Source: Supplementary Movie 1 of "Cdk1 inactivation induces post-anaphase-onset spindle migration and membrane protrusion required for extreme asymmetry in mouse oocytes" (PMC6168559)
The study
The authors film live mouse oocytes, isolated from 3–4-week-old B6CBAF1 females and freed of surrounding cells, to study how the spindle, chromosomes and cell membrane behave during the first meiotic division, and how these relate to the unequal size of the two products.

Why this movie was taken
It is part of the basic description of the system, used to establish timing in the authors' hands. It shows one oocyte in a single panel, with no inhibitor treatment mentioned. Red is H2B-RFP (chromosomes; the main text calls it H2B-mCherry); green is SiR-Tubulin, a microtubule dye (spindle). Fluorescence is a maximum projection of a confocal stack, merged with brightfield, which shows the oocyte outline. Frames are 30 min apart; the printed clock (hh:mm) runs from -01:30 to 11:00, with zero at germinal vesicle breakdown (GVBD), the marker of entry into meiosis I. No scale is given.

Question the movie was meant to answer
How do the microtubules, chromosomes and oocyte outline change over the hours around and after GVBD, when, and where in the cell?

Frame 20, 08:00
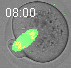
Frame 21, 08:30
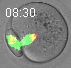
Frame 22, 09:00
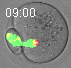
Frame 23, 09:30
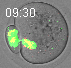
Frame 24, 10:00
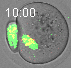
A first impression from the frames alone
The retained chromosomes finish anaphase deep in the oocyte, outrun their microtubules, then reverse back to the cortex. Seen: at 08:30 the retained H2B set lies nearer the middle of the oocyte than its cortex. About half of it projects past the tubulin signal at 09:00. By 09:30 the set has moved toward the neck by about 12% of the cell diameter and lies within a microtubule mass of similar length and inner reach; it stays subcortical afterwards. Known: the meiosis II spindle is held near the cortex and Cdk1 reactivates without an interphase. Inference: cortical placement in meiosis II may need a second, post-anaphase inward-to-outward movement, by capture into leftover half-spindle microtubules, pulling through the midzone tether, or actin-driven flow. Projection tilt could exaggerate the reversal.

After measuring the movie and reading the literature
Egg's chromosomes shift outward as second spindle forms
In one mouse egg, the chromosomes left after the first polar body forms change within 30 minutes from sitting at the tip of a shrinking half-spindle to lying inside a new microtubule mass, slightly nearer the polar body, which looks like normal assembly of the second meiotic spindle rather than an overshoot and return.

The decisive tests, three-dimensional tracks at minute spacing, actin or kinetochore labels, or cutting the midzone link, could not be run on these projected 30-min frames. What follows rests on one oocyte for the transition itself.

When a mouse oocyte completes meiosis I, half of its chromosomes leave in the polar body and half stay, at the inner end of the anaphase spindle. The first reader saw the retained set outrun its microtubules and then reverse to the cortex.

The set is deep at 08:00 and 08:30, 0.40 of the cell diameter, and half of it lies outside tubulin at 09:00. It outran nothing: between 08:30 and 09:00 it is no further from the neck (14.2, then 13.1 px), while the inner end of the microtubules withdraws from 15.7 to 13.0 px. In 4 of 4 other dividing oocytes the set also sits at the tip of a thinning half-spindle, though the overlay leaves it strongly exposed in only one of three measured. This is ordinary telophase.

At 09:30 the set is nearer the neck, 7.5 px, a change of about 9% of the diameter. Yet at 10:00 it is deeper again, so that the net change from 09:00 to 10:00 is only 3-4%, near reading error; from 08:30 to 11:00 it is about 12%. A sharp return is therefore not secure. The stronger change is relative: the set goes from the end of the microtubule mass (+5.6 px) to its middle (-0.7 px). Rigid tilt should not do that, although a nearly round spindle at 11:00 shows that turning out of plane occurs. The chromosomes at 09:30 are spread along the mass, not in a plate.

The best reading is a meiosis II spindle assembling around the chromosomes, with rotation and a modest outward shift. Drift toward the neck during telophase is above error in 2 of 3 other movies measured, one of them partly cell reshaping. None lasts into meiosis II.

Supplementary Fig 1a shows this movie at 08:30 and 10:30, omits the frames between, and says oocytes immediately enter meiosis II. The paper's migration measurements end with anaphase. Fast reassembly of the meiosis II spindle is published, as are the long-lived midbody and actin-based attraction of chromosomes to the cortex. What is left is a projected distance in one oocyte. Any separate transport step, by tether, motor or actin, is untested. Interest is low.

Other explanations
1. Tilt or rigid rotation toward the viewer as sole cause: needs about 55 degrees to shorten 13.1 to 7.5 px. For: maximum projection, near-round spindle at 11:00 (76 px area), wobble at 10:00. Against: rigid tilt would keep the set at the end of a shortened tubulin mass, which is not seen at 09:30. About 0.15 as sole cause; likely as a contributor to the measured shift.
2. A distinct active return (capture, tether pulling, actin flow): for, the shift occurs while the link persists; against, net shift 09:00-10:00 is near error, drift starts before the new spindle, and there are no force, actin or perturbation data. About 0.12.
3. Chromosomes driven past their microtubules: contradicted for 08:30-09:00, since tubulin retracts and chromosomes do not advance; about 0.03.
4. Display threshold or a time lag between channels: can enlarge the overhang, but the set is at the tip in 4 of 4 other dividing oocytes; cannot alone account for the change. About 0.05.
Repeated frames are excluded.

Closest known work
Nearest: PMC7253481 (opened), live mouse oocytes with EGFP-Map4 and H2B-mCherry; after anaphase I a bipolar MII spindle re-forms within 0.1 +/- 0.1 h of MII entry. Same: fast rebuilding around the retained chromosomes. Left as new: only the projected distance to the neck across that step, in one oocyte.
PMC10654508 (opened): mouse telophase I timeline; MII spindle present by about 3 h after anaphase onset and abscission apparently later. Same: midbody link outlasts early telophase. Differs: no chromosome position in the passages read.
PMC8448345 (opened): actin cap attracts chromosomes, streaming pushes the MII spindle to the cortex; furrowing in anaphase II. Differs: meiosis II, not the end of meiosis I.
PMC3690527 (opened): retained chromosomes promote the cortex-anchored MII spindle; no return described in the passages read.
PMC3179692 (opened): search words gave no match. PMC7760350 (opening only): ascidian polar bodies tethered by a midbody remnant.

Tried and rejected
Circle-fit depth is approximate once the cell is notched, so neck distance was used beside it; both show the 09:30 shift and both show the reversal at 10:00. Movie 4 was opened for a long record but does not divide, which used up a slot; no further movie could be opened. 'Stays subcortical' is loose: the set remains 0.26-0.31 of the diameter deep. 'Outrun' rejected. Nothing in Movies 2, 3, 7 or 13 tests the jump. Searches gave no direct report of the return, but cover only open titles and abstracts.

